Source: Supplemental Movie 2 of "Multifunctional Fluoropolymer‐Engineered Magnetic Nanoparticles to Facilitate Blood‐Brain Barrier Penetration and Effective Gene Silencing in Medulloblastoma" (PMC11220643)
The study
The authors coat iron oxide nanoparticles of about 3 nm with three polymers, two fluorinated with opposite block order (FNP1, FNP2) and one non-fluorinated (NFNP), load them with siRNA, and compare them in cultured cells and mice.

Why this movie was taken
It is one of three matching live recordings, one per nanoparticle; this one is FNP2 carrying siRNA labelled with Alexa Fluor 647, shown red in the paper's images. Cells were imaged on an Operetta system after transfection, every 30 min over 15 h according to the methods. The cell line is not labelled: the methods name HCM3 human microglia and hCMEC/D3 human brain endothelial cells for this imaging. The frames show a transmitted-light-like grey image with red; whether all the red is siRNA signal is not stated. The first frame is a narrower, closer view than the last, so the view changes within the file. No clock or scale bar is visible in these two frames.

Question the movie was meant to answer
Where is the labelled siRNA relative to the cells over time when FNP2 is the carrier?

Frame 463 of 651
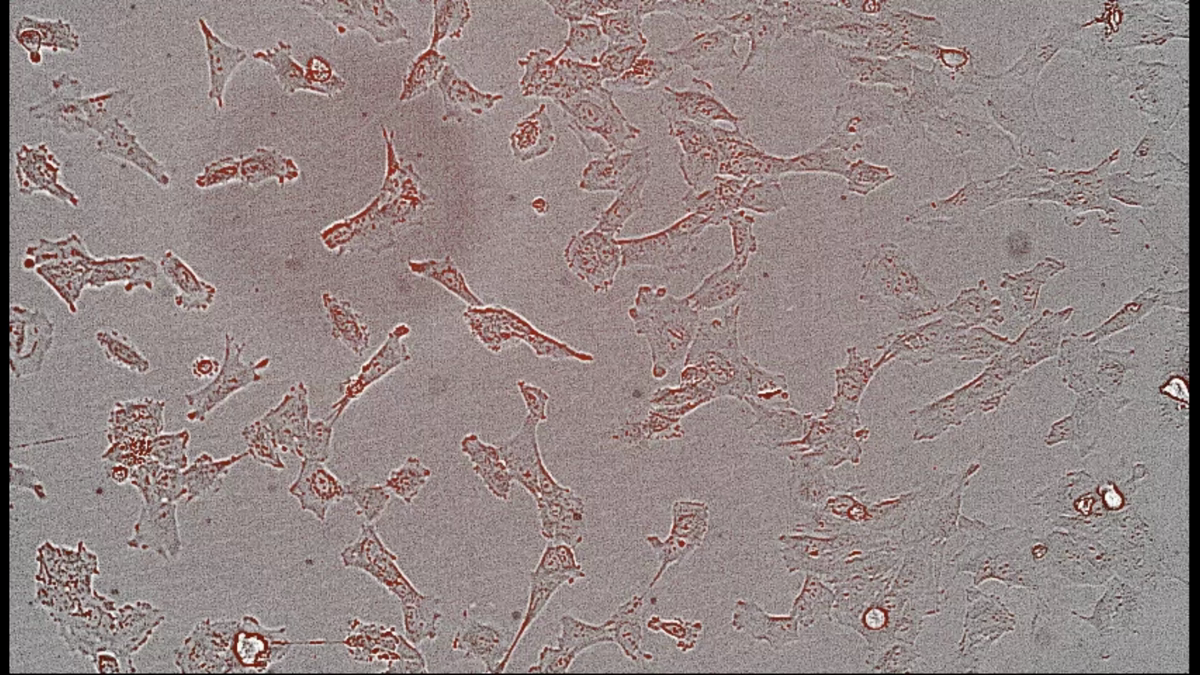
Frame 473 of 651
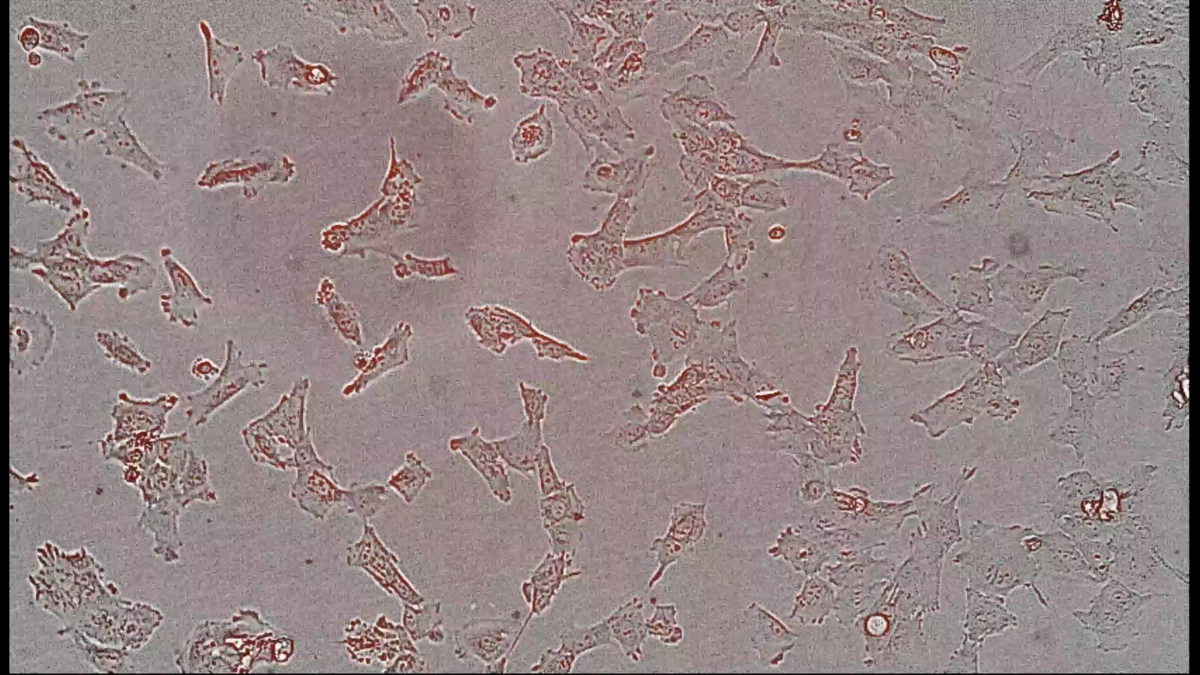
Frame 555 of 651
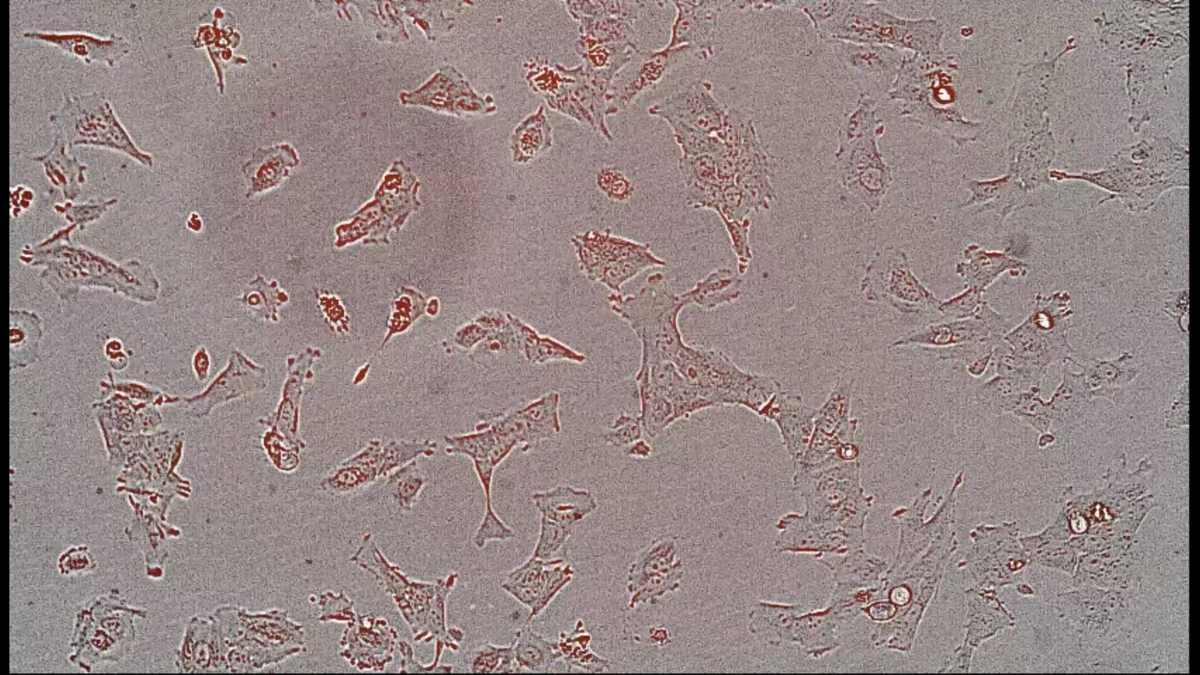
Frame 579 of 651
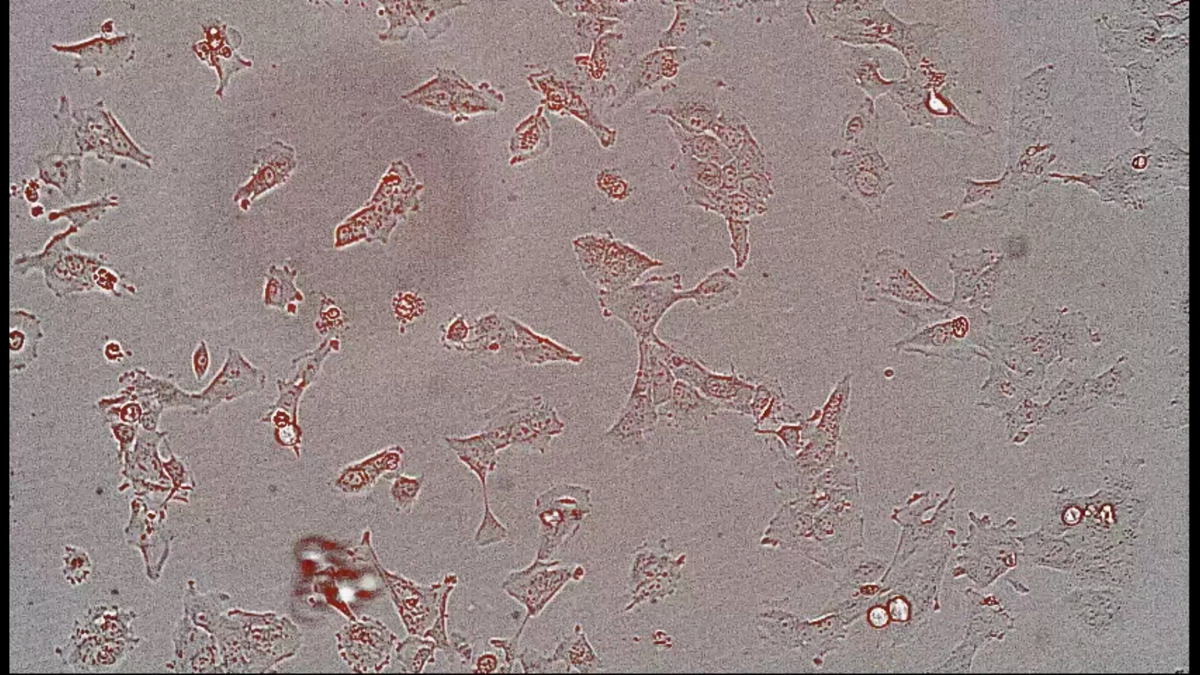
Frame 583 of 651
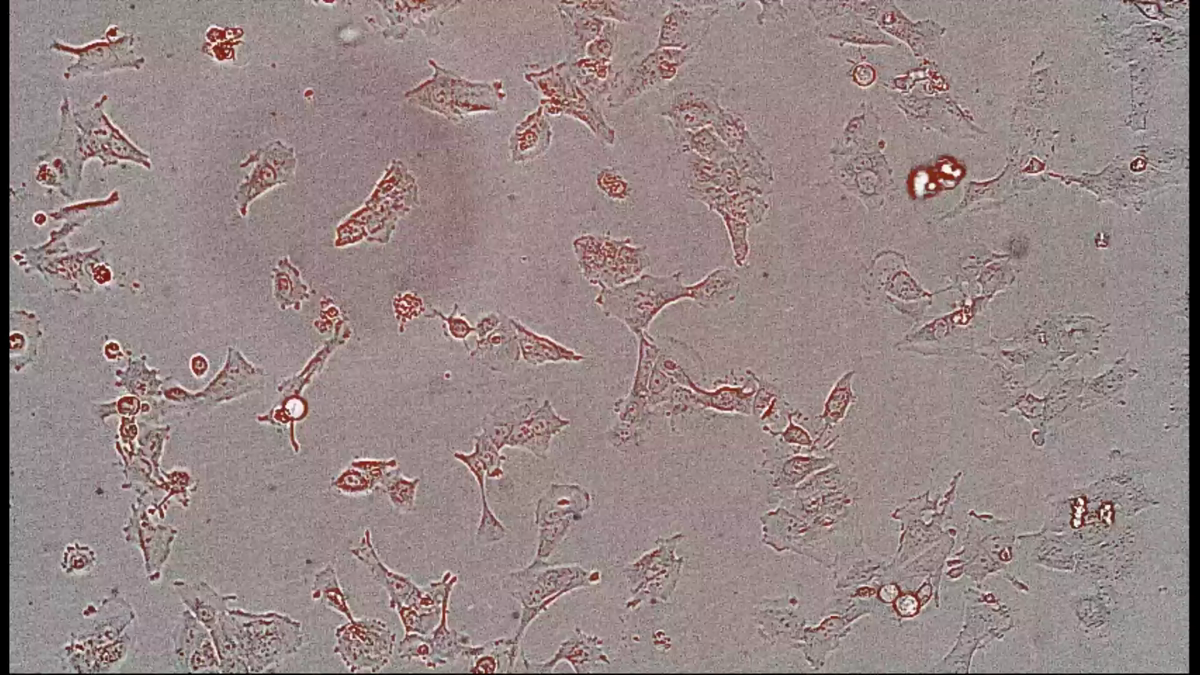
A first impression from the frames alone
The wide clip in the FNP2 file appears to be the same footage as the NFNP recording. The frames show an abrupt switch after frame 435 to a different magnification and a different cell population. My earlier comparison found the same cells, acquisition for acquisition, in the recording supplied for NFNP. One field cannot have received both carriers, so one file probably carries the wrong footage. Any fluorinated versus non-fluorinated reading from this part is unsafe. That it is a file-assembly error is inference.

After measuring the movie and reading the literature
FNP2 movie ends with the NFNP movie's footage
The last part of the movie labelled as one nanoparticle is, image for image, a wider crop of the recording published for a different nanoparticle, so that part cannot be used to compare the two.

What cannot be tested comes first: no metadata or on-screen label says which carrier the duplicated footage shows, or why it appears twice.

The movie should show where labelled siRNA goes when FNP2 carries it. It contains two recordings joined by one cut. Frames 1-461 show a narrow field through 14 acquisitions, the last cut short. From frame 462 or 463 a wide field runs through 18.

The wide field is the recording published for the non-fluorinated carrier. S3, shrunk to 0.552 without stretching, fits one fixed place in it. In 18 of 18 acquisitions the best match is the same time point, correlation 0.97-0.99, with no drift; neighbouring time points reach 0.20-0.40 because cells move. Background texture also matches in all 18, 0.72-0.97, against at most 0.15 for a neighbouring exposure, and so does the red pattern, 0.85-0.98 against 0.36-0.60. Similar cells or a second visit to the field would not give this. The same code finds the FNP1 recording in 0 of 18 and the FNP2 narrow field in 0 of 14 (at most 0.139), although those searches used limited scales and required the whole frame to fit.

So the observation is confirmed. That one field cannot represent both carriers assumes, as is usual, that each well received one complex. I think the S2 tail is the stray: S2 has its own field, which is cut short where the tail begins, and S3 would otherwise hold no NFNP data. An editing slip is likely (about 75%) but inferred. The tail's hold length is that of S1 rather than S3, so it was a separate export, not a copy of the S3 file. A deliberate unlabelled comparator, a mislabelled S3, or footage of neither carrier remains possible. Original exports would settle it.

The paper names S2 as FNP2 and S3 as NFNP and mentions no shared footage. Figures 3, 4 and 5 contain no Operetta frames; the confocal and flow evidence on uptake does not rest on the tail. What is lost is narrower: live evidence for FNP2 is the first 461 frames, and any FNP2-NFNP likeness or difference read from the tail is void. In these clips red mostly traces dark outlines; only S1 gains bright red over time.

No correction was found in PubMed Central. Overlapping microscopy images shown as different conditions are a described publishing problem (PMC4941872), and assembly slips are documented (PMC12068423). This is a data-file fault worth reporting to the authors, with no new biology.

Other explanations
(a) The footage is FNP2 and S3 is the wrong file: about 12%. Pixels cannot exclude it. Against: S2 already has its own field, and S3 would then hold no NFNP data.
(b) Deliberate comparator appended to S2: about 8%. Against: caption names only FNP2, no on-screen label, and the FNP2 clip is cut short. For: a wide view could have been added for context.
(c) Footage belongs to neither carrier: about 5%; no evidence either way.
(d) Different cells that look alike, or another exposure of one field: excluded, 18 of 18 acquisitions match in background texture (0.72-0.97 against at most 0.15).
(e) Zoom-out of the FNP2 field: 0 of 14 acquisitions register (at most 0.139). Limits: correlation falls fast when scale is wrong (0.62 at 0.56, 0.13 at 0.58), a check used only 8 scales, and the fine search covered acquisitions 1, 5, 9 and 13. An overlap too partial to contain the whole narrow frame was not tested.

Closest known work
PMC11220643 (source; opened, passages read): names the files FNP2 and NFNP and does not report the shared footage. Two searches for a correction returned only the original paper; one outside PMC cannot be excluded.
PMC4941872 (opened, passages read): 782 of 20,621 papers (3.8%) had inappropriate figure duplications; its category II is microscopy or blot images with a clear overlap, one shifted, rotated or reversed. Same: overlapping crops shown as different conditions. Differs: still figures, not a time-lapse movie, and not shown there for this paper. That survey regards simple duplication as the category most likely to be honest error; ours is an overlapping re-crop, so the survey does not settle intent.
PMC12068423 (opened): correction for a wrong microscopy image chosen while assembling a nanoparticle figure. Same: the kind of slip inferred here, there admitted by the authors. Differs: still panel, other study.
Left as new: only the specific overlap between S2 and S3.

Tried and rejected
Separate x and y scaling: best fit isotropic. Mirrored FNP1 and FNP2 in the wide clip: no match. FNP2 narrow, S1 and S3 against one another: at most 0.39, above the other negative controls; these values occur at the smallest scales, where tiny templates inflate NCC, and are far below the positive control, so this test is weak and only acquisitions 1 and 9 were used. Red as a way to identify the carrier: in FNP2 narrow, the wide clip and S3 red follows dark outlines (correlation with brightness -0.34 to -0.54) and bright red pixels stay at or below 0.18%; in S1 they rise from 0.04 to 1.21%. So a gain in red is detectable, but it does not separate FNP2 from NFNP. Viewing the Word pages failed. My earlier draft named a PMC id that no search had returned; it is removed.

